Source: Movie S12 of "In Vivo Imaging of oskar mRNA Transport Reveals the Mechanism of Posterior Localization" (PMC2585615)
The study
The authors film fluorescently labelled oskar mRNA particles in living Drosophila egg chambers, in wild-type and in mutants, and track the particles to learn how the mRNA behaves in the oocyte.

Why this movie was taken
It shows an oocyte mutant for staufen (stauD3, label "stau D3"), which lacks a double-stranded-RNA-binding protein that associates with oskar mRNA. The mRNA carries MS2-binding sites (oskMS2) and is labelled by MS2-GFP; small bright particles report oskar mRNA. The image is shown in grey. Large grey round structures are yolk vesicles, also visible in wide-field imaging. Dissected egg chambers in oil, wide-field deconvolution microscope, single focal plane. Posterior of the oocyte is to the right, so anterior is to the left. The movie opens with a wider view (scale bar 20 µm); by the end it shows a magnified area (scale bar 5 µm) with coloured lines and dots drawn on, apparently tracks of individual particles. Frame interval is not stated for this movie and no clock is printed.

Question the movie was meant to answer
Where are oskar mRNA particles in an oocyte without Staufen, and how, if at all, do they move?

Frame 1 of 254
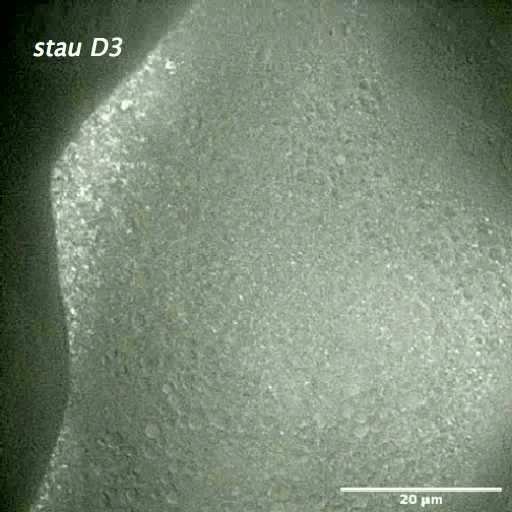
This oocyte lacks functional Staufen, and its *oskar* mRNA is concentrated at the anterior, where the message normally enters, rather than being cleared from there. MS2-GFP-tagged particles crowd beneath the anterior margin in an uneven layer, up to roughly 10 µm deep in places and 1–2 µm in others. Many fine specks, small and well separated, also lie in the deeper cytoplasm. Some are probably *oskar* particles, although yolk vesicles, visible in wide field without being RNA, give bright edges too.

From other work, dynein brings *oskar* mRNA from the nurse cells into the oocyte, and kinesin-1 then carries it toward the posterior on weakly polarized microtubules whose minus ends are concentrated anteriorly (PMC10202831). Many short runs in varied directions add up to net posterior transport, and local Oskar translation founds the pole plasm. Other *staufen* mutant oocytes also pile up *oskar* anteriorly, although some still reaches the posterior pole (PMC10202831).

The experiment asks which step fails without Staufen: coupling to motors, the speed or direction of runs, or release from the anterior. The accumulation would fit inefficient departure or continued delivery toward minus ends by dynein, but a single frame cannot tell anchored particles from moving ones. The posterior pole is not clearly in view, so its *oskar* content cannot be judged here.

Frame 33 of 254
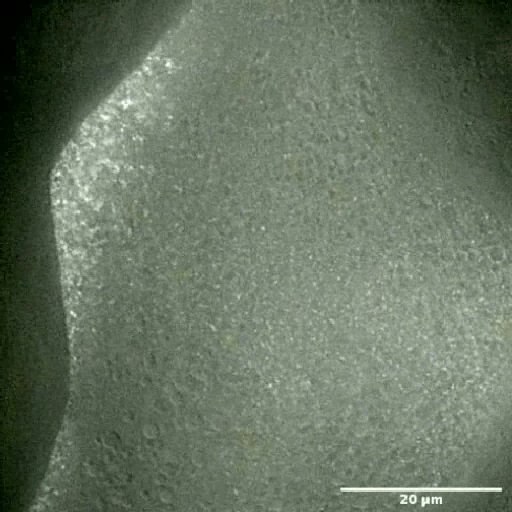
The anterior *oskar* pool persists over this interval: the mutant oocyte neither clears it nor spreads it visibly toward the posterior. The RNA-rich layer keeps its outline, its depth and its thin stretch along the lower anterior margin.

Within that stable layer, particles behave unevenly. A few large clumps near the upper margin hold their positions throughout. The largest, about 1 µm² in area, stays equally compact but changes from a smooth oval to a lobed outline, so it may be several particles rearranging while held together. The finer particles around it shift from view to view, so the layer is not a rigid deposit. Motor-driven runs, diffusion and movement through the focal plane could each cause this, and single grains are too crowded to follow.

Deeper in the oocyte, specks and vesicles rearrange more completely: their pattern loses most of its resemblance to itself within about 30 frames, whereas the anterior layer keeps well over half. Yet no deep region drifts as a whole by more than about 0.1 µm in four frames. Slow cytoplasmic movement could still carry RNA passively, so small displacement alone would not prove motor transport.

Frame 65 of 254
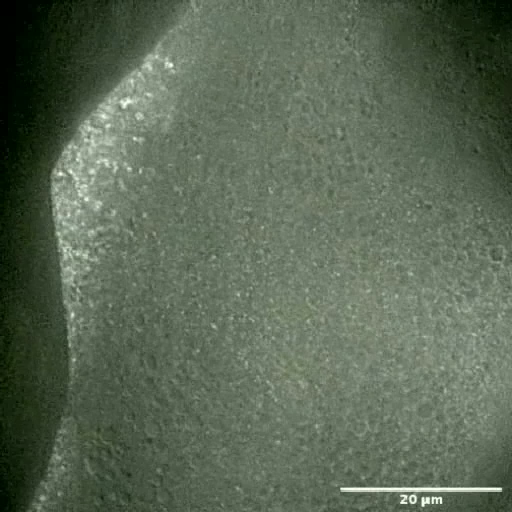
Without Staufen, the oocyte still holds its *oskar* at the anterior. The RNA-rich layer keeps its boundary and depth, and no front of particles advances from it toward the posterior. The large clumps near the upper margin again stay in place, within about a quarter of a micrometre. The largest keeps the lobed outline it had taken on and becomes slightly smaller, about 0.9 µm², and brighter against its surroundings. Such clumps are probably tethered or trapped, while finer particles around them keep changing arrangement.

Fine specks in the deeper cytoplasm change their pattern between views without a shared direction. Some are probably *oskar* particles that have left the anterior or never joined its pool, but net transport cannot be read from them. One large yolk vesicle stays nearly fixed as others come into or leave focus, and the region as a whole hardly shifts, which argues against strong bulk streaming there.

The diffuse glow in the deep cytoplasm falls by about 14% over this interval, and the anterior layer by about 5%. The decline is smooth and covers the whole oocyte, so bleaching explains it without RNA loss.

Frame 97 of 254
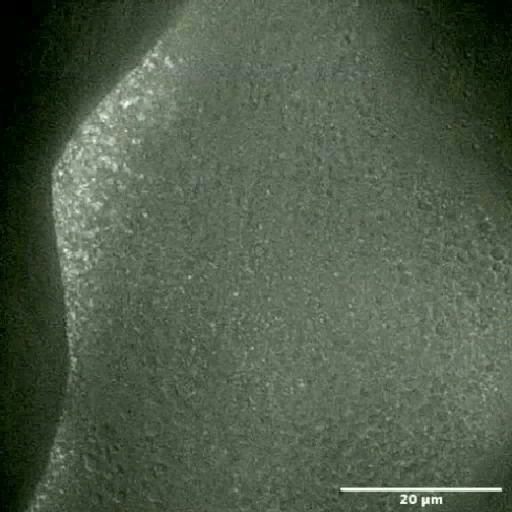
The Staufen-deficient oocyte still shows no net export of *oskar* from the anterior. The RNA-rich layer keeps its depth, its lower thin stretch and its large clumps by the upper margin, while finer particles within it go on rearranging. Any departures are therefore too few, or too well balanced by returns and new arrivals, to thin the pool visibly.

Deeper in the cytoplasm, isolated bright specks appear and vanish between views, but one small cluster stays almost in place throughout. A large yolk vesicle farther toward the posterior also barely moves as a neighbour comes into focus. Strong steady flow through these spots is therefore unlikely, though brief motor-driven runs could be missed at this sampling.

The deep cytoplasm keeps dimming, but its specks lose brightness only in step with the glow around them, so they are as distinct and about as numerous as before. Gradual loss across such a wide area fits bleaching of MS2-GFP better than posterior-directed transport, so it should not be read as RNA clearance.

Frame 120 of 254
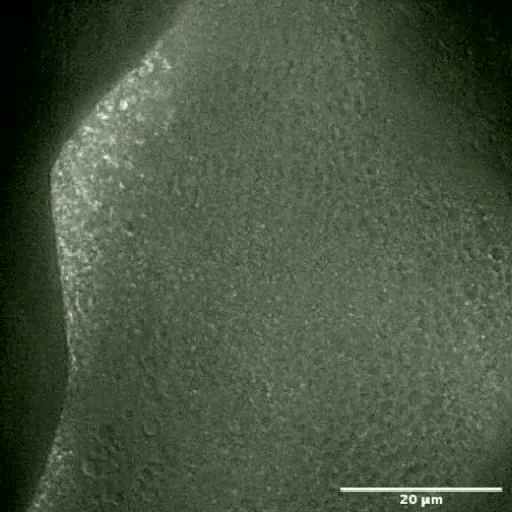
Without Staufen, the oocyte goes on holding *oskar* near its anterior, and part of this retention occurs away from the cortex itself. Besides the large clumps at the upper margin, a few bright clumps near the inner edge of the RNA-rich layer, several micrometres from the membrane, keep almost the same places throughout. Direct anchoring to the cortex therefore cannot explain all the persistence. Those inner clumps may be caught in the dense anterior microtubule network or simply be too large to move easily.

The pool is not wholly static. The largest clump draws in or loses its side lobe and becomes nearly round, about 0.6 µm², and the inner part of the thick layer grows fainter relative to the part next to the membrane. No stream of particles is seen leaving the layer. Yolk vesicles toward the posterior gain slightly sharper outlines, continuing a slow trend, so a gradual focus change could account for the fainter inner zone as well as real departure could.

The deep specks keep their contrast against the dimming glow, so the general fading still points to bleaching rather than removal of *oskar*.

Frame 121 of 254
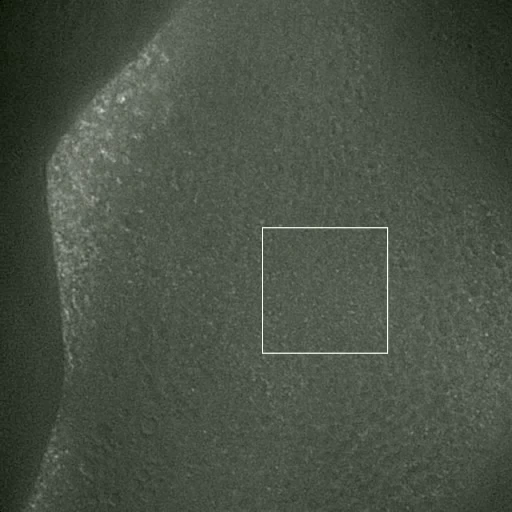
The oocyte itself does not change here. The same large *oskar* clumps, including those at the inner edge of the layer, keep their places relative to one another, and the anterior pool has the same outline. The lower contrast affects the space outside the oocyte as well, so it is a display change and not RNA loss.

The authors now mark a square about 15 µm wide in the deeper cytoplasm, roughly 25 µm from the anterior margin and well outside the RNA-rich layer. This separates two questions: whether *oskar* leaves the anterior efficiently, and whether RNA already in the cytoplasm can still move. Particles in the anterior layer are too crowded to follow singly, whereas those in the square are fine and faint but better separated. If they make fast, directed runs, motors can probably still engage *oskar* without Staufen, and the defect would lie in how often runs occur, their directional bias, or release from the anterior. At this scale no run can be identified.

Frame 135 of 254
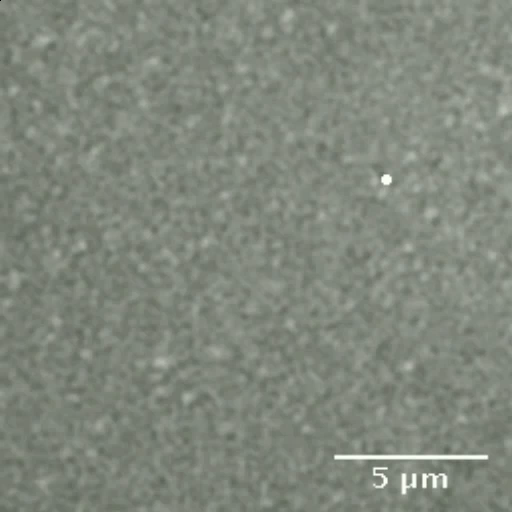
Without Staufen, some *oskar* probably does reach the deeper cytoplasm. Enlarging the marked area, about 17 µm across, resolves scattered specks a few tenths of a micrometre wide. They show no dense pool, posterior-pointing front or obvious alignment into files. Many barely exceed the background, so small *oskar* particles, yolk-vesicle edges and noise cannot all be told apart.

This is not a later moment in the oocyte's life. The enlarged view returns to the start of the recording, so frame 135 repeats frame 1 for this area. It is also mirrored across the anterior-posterior axis, which leaves anterior and posterior directions unchanged. Deep particles can therefore be compared directly with the anterior pool at the same instant, and without marks in the opening frames.

The solid dot toward the posterior side is drawn on and apparently marks where a track begins. A dim particle lies about half a micrometre from it. A fast, straight run by a marked particle would suggest motor coupling without Staufen, whereas slow drift shared with its neighbours would suggest cytoplasmic flow.

The wide view before this enlargement is one held image, so its lack of change is not evidence of anchoring.

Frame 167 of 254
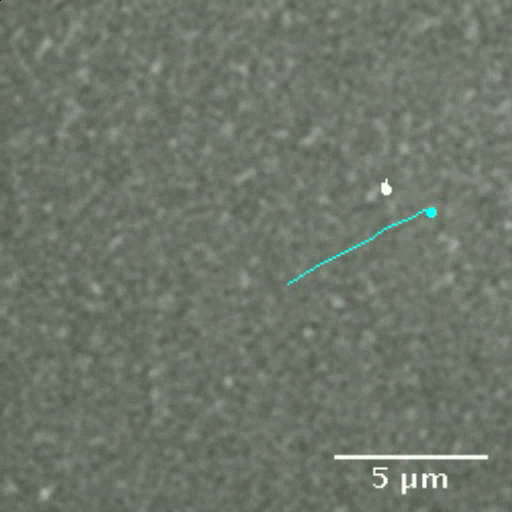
Without Staufen, an *oskar* particle in the deeper cytoplasm can still make a long, directed run. The authors' track appears late in this interval and extends about 5.3 µm, almost straight and obliquely toward the posterior, within seven frames. It advances nearly 1 µm per frame at first, then slows to about 0.2 µm. A faint speck follows the same course at the same time in the unmarked opening view, about half a micrometre beside the drawn line, so the run is not only an annotation.

By contrast, the first marked particle shifts only about 0.3 µm over the whole interval, although the run passes little more than 1 µm from it. The surrounding cytoplasm drifts by hundredths of a micrometre per frame at most. Local flow should have carried both, so transport along a microtubule is the better explanation. Kinesin-1 is the probable motor for a posterior-directed run, but neither motor nor filament polarity is visible.

Staufen therefore seems dispensable for motor coupling itself, which agrees with *staufen* knockdown leaving kinesin-1 association with *oskar* unreduced (PMC10202831). Suspicion shifts to run frequency, directional bias or anterior release, which one selected run cannot separate. The frame interval is unstated; if it matched the 0.6–0.7 s of the study's other *oskar* movies, the fastest part would be roughly 1.3–1.6 µm/s.

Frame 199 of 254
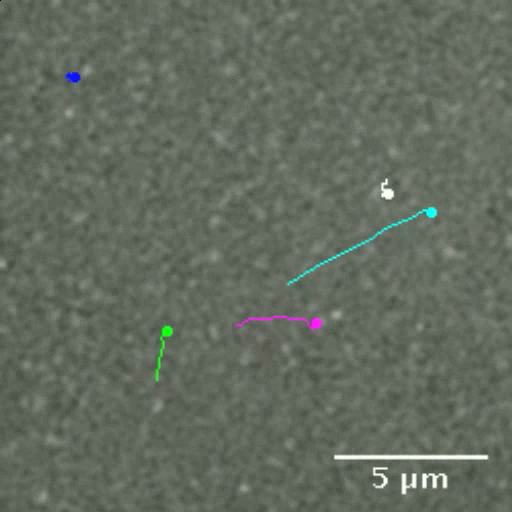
Without Staufen, *oskar* particles keep making directed runs, and these runs do not share one direction. One track extends about 1.6 µm almost across the anterior-posterior axis, covering most of it within about six frames. Its particle is dim, cannot be followed clearly over the whole path and is lost by the end, so a stop is not shown. A later particle covers about 2.6 µm toward the posterior, starting slowly and then advancing steadily, with a small sideways hook at the end. Two other particles, one marked near the anterior side and the first one marked, only jitter within about half a micrometre. Both are visible as specks beside their marks, so these really are particles staying in place.

Runs at different times and angles beside nearly stationary particles argue further against shared flow. They fit motors moving on differently oriented microtubules, with the stationary particles probably unbound from motors or tethered. The first long track does not grow further, and by now no distinct speck lies at its end. The mark is probably just retained after the particle left focus, so a pause cannot be inferred.

Three selected tracks so far, two of them posterior-directed, show that motility survives, but cannot measure directional bias or how often particles move.

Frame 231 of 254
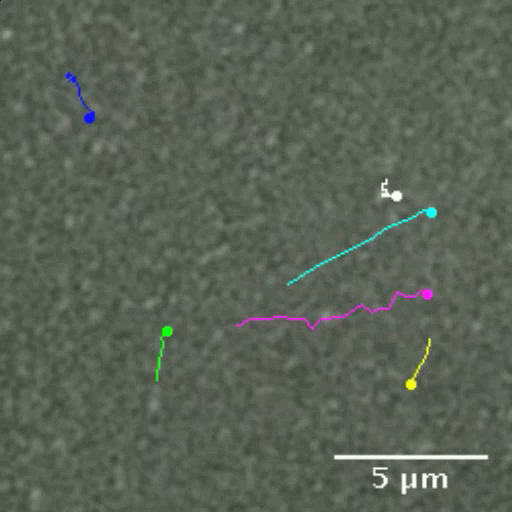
Without Staufen, an *oskar* particle can still switch from near-stillness to directed motion. The particle near the anterior side, which had only been jittering, runs about 1.4 µm, mostly across the axis and slightly posteriorly, within about ten frames. It is bright enough to be seen beside its mark, still at first, then drawn into a streak as it moves. It was therefore not permanently anchored, which weakens tethering as the explanation for its earlier stillness. It had probably lacked an active motor or a usable microtubule.

The hook noted earlier did not end the second posterior run. That particle advances another 3.7 µm, fast at first and then slower, along a zigzag that suggests microtubule switching or brief detachments, although tracking error could add kinks. It then rests in place for about a dozen frames before fading from view. A bright speck beside its path barely moves throughout, again arguing against flow.

Late on, a faint particle covers about 1.6 µm in three frame steps, mostly crosswise but slightly toward the anterior. Mixed directions fit kinesin-1 on weakly polarized microtubules. Dynein is equally possible: in ooplasm extracts, depleting Staufen removes the usual plus-end bias and lengthens and speeds minus-end runs (PMC10202831). Motility clearly survives, but these selected tracks still cannot measure its frequency or bias.

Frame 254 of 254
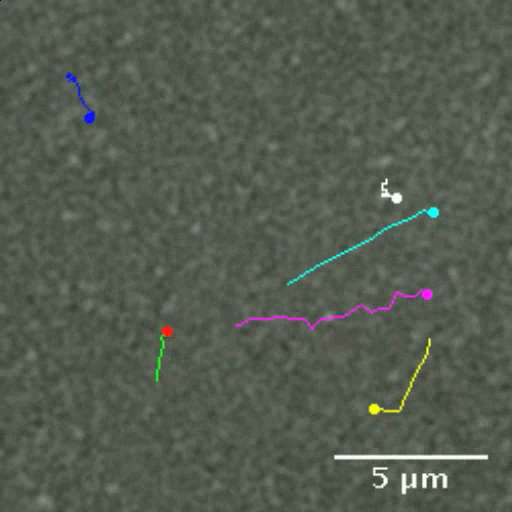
An *oskar* particle without Staufen can also head partly toward the anterior, though only the first part of this last track is well supported. The particle that had started crosswise is drawn advancing about another 0.9 µm along its straight course in two frames. The mark then waits about three frames at a corner, turns by roughly 70° and moves about 0.85 µm almost directly anteriorly in three more. No distinct particle is visible at the corner, and a speck at the final position does not move while the mark travels to it, then fades within about ten frames. The turn may be a real transfer between microtubules, but loss of focus and linking to a second particle would look the same.

The first marked particle remains visible and moves only 0.1–0.2 µm. The other marks stay put, but no distinct particle persists beneath most of them, so they do not show lasting pauses.

Overall, *oskar* piles up anteriorly although some deeper particles move at the same time in varied directions, including long posterior runs. Staufen is therefore not strictly required for movement. Whether its loss alters run frequency, bias or anterior release needs many tracks compared with wild type. In extracts, its depletion abolishes the roughly twofold plus-end bias (PMC10202831), which could leave dynein returning *oskar* to the anterior.

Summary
From other work, dynein delivers *oskar* mRNA to the oocyte and kinesin-1 then carries it on weakly polarized microtubules, so many differently directed runs add up to posterior transport. In this *staufen* mutant, *oskar* stays in an uneven anterior layer, up to about 10 µm deep, throughout frames 1–120. Large clumps hold their places but change shape, finer grains rearrange, and no front advances posteriorly. The inner layer grows fainter late on (97–120), through focus or departure. The smooth general dimming is bleaching.

The enlarged view (frames 135–254) replays frames 1–120 of the deeper cytoplasm, mirrored across the anterior-posterior axis. The runs therefore happened while the anterior pool persisted, and the unmarked opening frames can be used to check them. Five tracks show runs:
- about 5.3 µm obliquely toward the posterior in seven frames (by 167)
- about 1.6 µm crosswise (by 199), its particle dim
- about 6 µm net toward the posterior (by 199, continuing to 231)
- about 1.4 µm mostly crosswise (by 231)
- about 2.5 µm mostly crosswise, then 0.85 µm anteriorly (by 254), its second leg doubtful

A sixth particle jitters, drifting about 0.7 µm in all by its mark. Nearly still neighbours argue against shared flow and for motors on differently oriented microtubules. Times are frame numbers because the interval is unknown.

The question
Partly answered. Without Staufen, the densest visible *oskar* lies along the anterior (frames 1–121), with small, separated particles deeper. The posterior pole is not clearly in view, so its *oskar* content remains unknown. Some deep particles make directed runs, including long posterior ones, while others scarcely move (frames 167–254). Three of the five runs are clearly followed by a particle in the unmarked frames; the marks sit about half a micrometre away from the particles and often remain after they are lost. Staufen is therefore not strictly required for motility. The movie does not show whether its loss changes speed, run frequency, directional bias or anterior release: the tracks are few and selected, the interval is unstated, there is no wild type here, and anterior particles are too crowded to follow. In extracts, Staufen depletion removes the plus-end bias of *oskar* runs and enhances minus-end ones (PMC10202831), a likely cause of the anterior pool.

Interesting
1. Bright clumps several micrometres inside the anterior margin stay in place (frames 97–120). *oskar* may be trapped by dense microtubules, or as oversized assemblies, as well as by cortical anchoring. Persistence is fairly sure, cause unsure. Photobleach or photoactivate the clumps, with and without microtubule depolymerization.

2. The longest posterior run zigzags and then rests for about a dozen frames (199–231). The particle may transfer between microtubules or lose its motor at the end. The run and rest are fairly sure, the kinks less so, because tracking error could add them. Image *oskar* with labelled microtubules and plus-end markers, then reduce kinesin-1 or dynein.

3. A particle jitters, then runs (frames 199–231), while another barely moves little more than 1 µm from a long run (by 167). Motor engagement, rather than motor ability, may limit transport. The switch is fairly sure, the interpretation tentative. Measure waiting times between runs in many particles, mutant against wild type, with motors labelled.

